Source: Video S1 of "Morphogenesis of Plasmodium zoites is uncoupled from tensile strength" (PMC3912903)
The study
The authors work with Plasmodium berghei, a malaria parasite. They make a line in which G2 carries a GFP tag (G2/GFP) and a line lacking G2 (G2-KO), and examine the location of G2 and its role in ookinetes and sporozoites, two motile stages found in the mosquito.

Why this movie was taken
It belongs to the ookinete motility assay; the G2/GFP line is the control for comparison with G2-KO and IMC1h-KO (lacking another cortical protein). Ookinetes cultured overnight from unpurified infected blood were mixed with an equal volume of Matrigel, which was left to set under a coverslip. Single greyscale transmitted-light panel; no fluorescence is shown. By the methods, one frame every 10 s for 10 min (61 frames). No clock or scale bar is visible in the frames seen. The assay used either DMSO solvent or the calcium chelator BAPTA-AM; which applies here is not stated.

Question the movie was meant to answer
Does the ookinete move through Matrigel, and if so, how far and in what manner?

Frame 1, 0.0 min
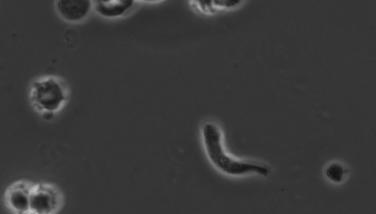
The system is a *Plasmodium berghei* ookinete, the motile stage that in the mosquito must leave the blood meal and cross the midgut wall. In other work, ookinetes glide without cilia or lamellipodia. Myosin A, anchored in the inner membrane complex beneath the plasma membrane, drives short actin filaments rearward; these are coupled to secreted surface adhesins such as CTRP, so the cell is pushed forward, with calcium and cGMP signalling controlling the motor. Subpellicular microtubules and a cortical network containing IMC1h give the cell its shape and stiffness. G2 is another cortical protein, so the assay asks whether a parasite with G2, or one without it, can turn motor force into travel through Matrigel.

This ookinete is fully elongated and strongly curved, with one broad, blunt end and one narrowed end, so zygote-to-ookinete transformation appears complete. The blunt end is probably apical and would lead, but only movement can confirm that. Its bend could be intrinsic curvature or a moment of active flexing. The rounded cells around it are probably red and white blood cells from the unpurified culture, useful as non-gliding references for drift. A single frame shows neither motility nor which parasite line this is.

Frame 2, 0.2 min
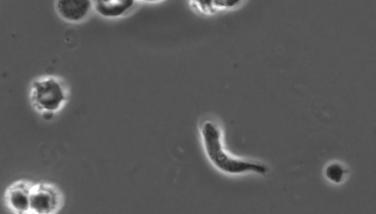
The ookinete appears to have started, or to be continuing, a slow forward glide led by its blunt end. That end has advanced by a few percent of body length, while the narrow end has drawn in by about the same amount toward the bend. The neighbouring blood cells stay in place, so stage or gel drift is unlikely to explain the shift. The bent middle keeps nearly the same outline, which suggests that the body is sliding along its own curve rather than swinging sideways or straightening. This gives early support to the blunt end being apical.

Such a step would fit myosin A pulling adhesin-linked actin rearward along the cortex, with the pellicle holding the curved shape as the cell advances, though neither motor nor adhesins are visible here. One small step over about 10 s could still include some flexing, and it cannot establish sustained motility or identify the parasite line.

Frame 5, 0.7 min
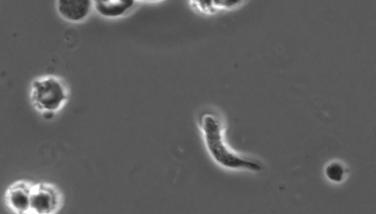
The ookinete keeps gliding with its blunt end in front. Over about 30 s that end advances steadily by roughly 7% of body length, and the narrow end draws in by a similar amount. A granular feature near the bend moves forward by about the same distance, so the whole cell is travelling rather than just extending its tip. Neighbouring blood cells stay put, and the repeated small steps strengthen the case that the blunt end is apical and that the motor is engaged.

The body does not simply slide around a fixed curve, as I suggested earlier: the bend shifts inward and opens slightly, so some flexing accompanies travel. The pellicle probably yields elastically as traction builds unevenly along the cell. The leading end's growing bright rim suggests it is tilting out of focus, perhaps along a three-dimensional path through the gel, so the measured advance may be an underestimate.

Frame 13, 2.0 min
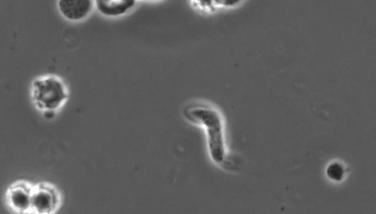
The ookinete is still gliding with its blunt end in front, but it is now steering out of its original curve. It first advances fairly straight; from about 1.3 min the front swings to one side, most sharply after 1.5 min, while the rear keeps drawing in by roughly a quarter of body length. The front now bends opposite to the rear curve, giving an S-shaped outline, and the blood cells again stay put.

The narrow rear blurs by 1.2 min, before the main turn at the front, so different parts of the cell probably lie at different depths. In other work, *P. berghei* ookinetes corkscrew through Matrigel. An S-shaped projection fits a helical path, with motor force directed obliquely along the cortex so that the cell rolls as it advances. Rolling itself is not resolved, and active bending or deflection by the gel remains possible. Sustained travel shows a working motor but does not identify the parasite line.

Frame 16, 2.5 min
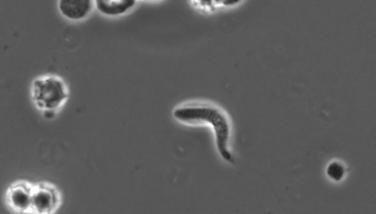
The ookinete continues forward while its body settles into a more nearly level plane, which supports the earlier idea of a three-dimensional, helical path. Both ends sharpen as the middle shifts outward by several percent of body length, yet the blood cells keep their sharpness and position, so refocusing is an unlikely cause. A curved, stiff cell rolling about its long axis would probably do this, swinging tilted ends into the plane and the bend sideways; active flexing could contribute, and no surface mark shows rotation directly.

A pale granular patch moves toward the bend, so the cell is travelling and not merely tilting. The front's apparent advance, roughly a tenth or more of body length, partly reflects levelling. Most change comes before 2.3 min; the last step is small, perhaps because motor force is turning the cell more than advancing it, or because traction has briefly weakened.

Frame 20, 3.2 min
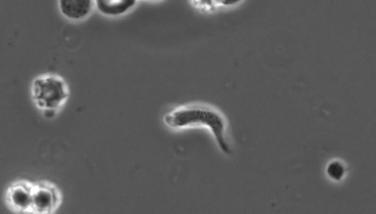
The ookinete resumes clear forward travel, so the small step at 2.5 min was not a lasting loss of traction. The blunt end advances by roughly a tenth of body length and dips toward the inside of the bend. Its visible advance is fastest up to 2.8 min, while the narrow rear draws in mainly after that. A pale granule, probably a vacuole or pigment-bearing vesicle, passes from the bend into the front half.

From 2.8 min the apical tip turns pale with a bright rim, while blood cells stay sharp, so the front is probably tilting out of the focal plane again, as it seemed to at 0.7 min. Recurrence after the level phase fits a helical path, with the stiff, curved pellicle carrying the tip through different depths. Tilt would also explain why the granule travels slightly farther than the tip appears to, although internal movement or rolling could contribute. The pale tip need not mean a change in the apical cytoplasm.

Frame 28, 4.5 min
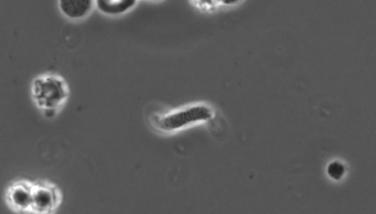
The ookinete keeps gliding while both its ends pass out of the focal plane, leaving the granular middle sharp and nearly straight. From 3.7 min the narrow rear fades progressively into a faint, broad outline beside the bend; from about 4.0 min the apical tip blurs too, and its faint outline starts to curl away from the side toward which the rear still bends. The straight middle is therefore probably the stretch between two opposite bends, as expected of a helically shaped body. A flat crescent turned edge-on would also look straight, but would not by itself bend its ends to opposite sides; active bending remains possible, and handedness cannot be read.

The rear's persisting ghost argues against it having been resorbed or having shortened to this extent. The stretch in focus keeps roughly the same place in the gel, yet its granules move forward by about 15% of body length, as much after 3.8 min as before, and both ends advance by slightly more. Traction has not weakened: the cell is probably sliding through a bend that stays put.

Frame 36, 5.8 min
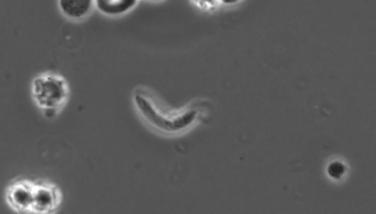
The ookinete is gliding into a new bend, and its crescent now curves the opposite way from the one at 3.2 min. The front turns away from the rear's side, so that around 5.0 min the cell is S-shaped, with the rear's faint ghost still bent to the old side. The leading end then darkens and sharpens progressively, returning to the focal plane ahead of the rear, and by 5.8 min the new bend dominates the outline. The rear of the focused segment draws forward by roughly 15% of body length, mostly after 5.3 min, and granules inside it move forward by a similar amount. The ghost shifts forward too and the blood cells stay put, so this is real travel.

This fits myosin-driven gliding along a helical path, the rear following the front through successive bends and depths. A flat crescent simply rolling would have levelled both ends together and would not have formed an S, so the body is probably helically twisted, or else flexing. The leading end now looks slimmer, so bluntness alone is a poor guide to polarity; travel direction is the better one.

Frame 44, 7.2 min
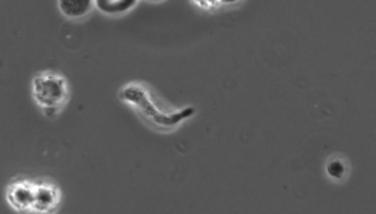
The ookinete keeps gliding, and its rear now follows the front into the focal plane. The rear's ghost persists until 6.2 min, then resolves by 6.3 min into a dark, narrow end, confirming that the rear was only out of plane and had not shortened. From then the rear draws forward by roughly 15% of body length, while blood cells stay put, so the cell is really travelling.

As the rear sharpens, the front broadens, and from 6.7 min it turns pale and bright-rimmed and swings outward, opposite to the main bend. It is probably tilting to another depth as it steers. The crescent at 5.8 min repeated the pose at 0.0 min, and this outward swing of a pale front repeats that of 1.0 to 2.0 min, although the rear is sharper now than at 2.0 min. This fits a helical path with a turn of between five and six minutes, though one recurrence cannot establish a period. Ookinetes tracked in Matrigel elsewhere averaged 1.6 min per turn [PMC4286792], so this cell turns slowly. The front's slimness at 5.8 min was probably an effect of orientation or focus, so the broad end still leads. The waist near the rear could reflect local squeezing by the gel, but twisting or tilt could also produce it.

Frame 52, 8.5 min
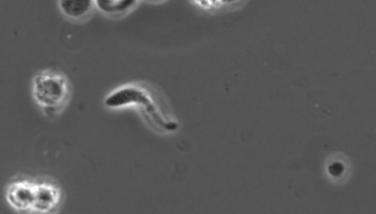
The ookinete glides steadily ahead, its rear threading through the turns its front has already made. The front advances by about a fifth of body length and the rear by about a quarter, at a fairly even pace, while the blood cells stay put. The rear bend stays near the same place in the gel as the body slides through it, leaving only a short terminal hook. The front bend also holds its place and becomes the main curve, so the crescent has reversed a second time and curves as it did at 3.2 min.

Each reversal begins at the front and passes rearward, which argues further against a flat crescent rolling as one piece. A helical body screwing along its own track would produce it, and in other work *P. berghei* ookinetes share a left-handed corkscrew shape [PMC4286792]. A flexible body following a channel in the Matrigel would do so too; rotation itself remains unresolved. The apical half darkens and sharpens progressively from about 7.5 min, supporting tilt as the cause of its earlier paleness. The region ahead of the dark rear tip looks thin and pale, through squeezing or a change in depth.

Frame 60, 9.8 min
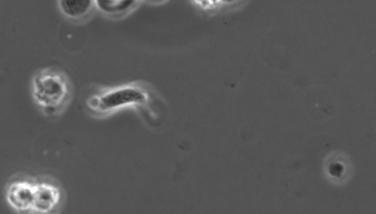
The ookinete keeps gliding while both ends leave the focal plane, leaving its granular middle sharp and nearly straight, much as at 4.2 to 4.5 min. Tip and rear each advance by roughly a fifth of body length, and the blood cells stay put. The rear tip loses its dark outline between 8.7 and 9.0 min but persists as a ghost that keeps moving forward. This favours depth over squeezing as the cause of the thin, pale region ahead of it at 8.5 min.

The return of this pose after about five and a half minutes, following two reversals of the bend, strengthens the case for a helical path, although rolling and handedness remain unresolved.

From 9.0 min the apical tip becomes a pale ring ahead of a slight neck. The tip looked almost the same from 2.8 to 4.2 min and was dark and solid in between, so the ring comes and goes with the cycle and is probably the tip tilting toward the viewing axis. A new vacuole or squeezing at this spot in the gel is less likely. Near the end of the recording, the motor still sustains travel through Matrigel. Ookinetes lacking G2 are reported to be misshapen and slow [PMC6689960], so a slender cell on a helical path would suit the G2/GFP control, but one cell cannot identify the line.

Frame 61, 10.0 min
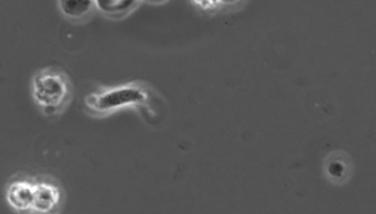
The ookinete is still gliding as the recording ends, sliding through its existing bend without changing pose. The apical tip advances by about 3% of body length and the rear's ghost draws in slightly, while blood cells stay put. The sharp middle keeps its place, but the granules inside it move forward by about 3% too: the bend stays fixed in the gel, and each part of the body comes into focus as it passes through the focal plane. This fits the track-following seen at 8.5 min.

The apical ring moves with the tip and fades slightly, as it did at 4.2 to 4.5 min, which again suggests further tilt.

Over ten minutes this ookinete has sustained directional travel through Matrigel, by repeated turns and depth changes that fit a helical path, so its motor and adhesion work. Rolling, handedness and the vertical part of its travel remain unmeasured. Whether G2 or calcium matters to this needs comparison with the other lines and treatments.

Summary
A *Plasmodium berghei* ookinete glides through Matrigel. In other work, myosin A beneath the plasma membrane drives actin coupled to secreted adhesins rearward, while inner membrane complex, cortical network and microtubules maintain cell shape; none of these is visible here.

The mature, curved cell begins advancing broad end first by 0.2 min, and that end leads throughout. The front steers out of the first curve by 2.0 min, giving an S-shape, and by 3.2 min the crescent curves the opposite way. At 4.5 min both ends lie out of focus around a sharp, nearly straight middle while granules inside keep moving forward. An S of the opposite sense at 5.0 min leads to a second reversal by 5.8 min, and another S at 7.2 min to a third by 8.5 min. Each bend forms at the front, stays roughly where it is in the gel, and is passed through by the rear. Both ends leave focus again by 9.8 min. This cycle suggests a helical path, probably with rolling.

Blood cells shift by only a few percent of the ookinete's body length, and some blur slowly and steadily as the focus drifts. That one-way drift cannot account for parasite ends that leave focus and return.

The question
Partly answered: yes, this ookinete moves through Matrigel. Between 0.0 and 10.0 min its leading end travels about 1.5 body lengths in a straight line and the rear about 1.4, far more than blood-cell drift. The projected path is about 1.8 body lengths, and vertical travel is unmeasured. Body length itself stays constant. A GFP-tagged control line in a similar assay elsewhere moved 42.6 µm in 10 min with cells 11.5 µm long, nearly four body lengths [PMC4303705], so this cell looks slow. Without a scale bar, speed in micrometres cannot be given reliably.

The manner is sustained, one-directional gliding with alternating bends and changes of depth. Poses recur at an average interval of about 5.7 min, which supports a helical path, but rotation and handedness are unresolved. Ookinetes lacking G2 or IMC1h are reported to be misshapen and slow, and IMC1h mutants move in straighter paths [PMC6689960]. This cell's slender, curved shape and alternating bends fit the G2/GFP control better, but its slowness does not, and the calcium chelator may or may not be present. One cell cannot show what G2, IMC1h or calcium contributes.

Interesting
1. A slow stride of ordinary length. Each cycle of about 5.7 min carries the tip 0.8 to 0.9 body lengths. In other work one helical turn takes 1.6 min and advances 12.6 µm [PMC4286792], roughly one body length. This cell may follow a helix of ordinary shape at reduced speed, as if cell shape sets the pitch and the motor sets the pace. Confidence is moderate to low, from fewer than two cycles. Fast three-dimensional imaging with a surface mark, across control and mutant lines, would test it.

2. Bends that stay in the gel. The rear passes through turns the front has made, most clearly around 8.5 min, and granules move through a bend that holds still near 4.5 min. A corkscrew-shaped cell may screw along its own track, or a flexible body may follow a channel. Confidence in the track-following is fairly high, and in its cause low. Beads embedded in gels of different stiffness could separate these possibilities.

3. A ring at the apical end that comes and goes. The tip looks like a pale ring ahead of a neck from 2.8 to 4.2 min and again from 9.0 min, and is dark and solid in between. Tilt of the tip at one phase of the turn is the likeliest cause; squeezing or a vacuole is less likely. Confidence is moderate. Confocal stacks with membrane and apical markers would help.

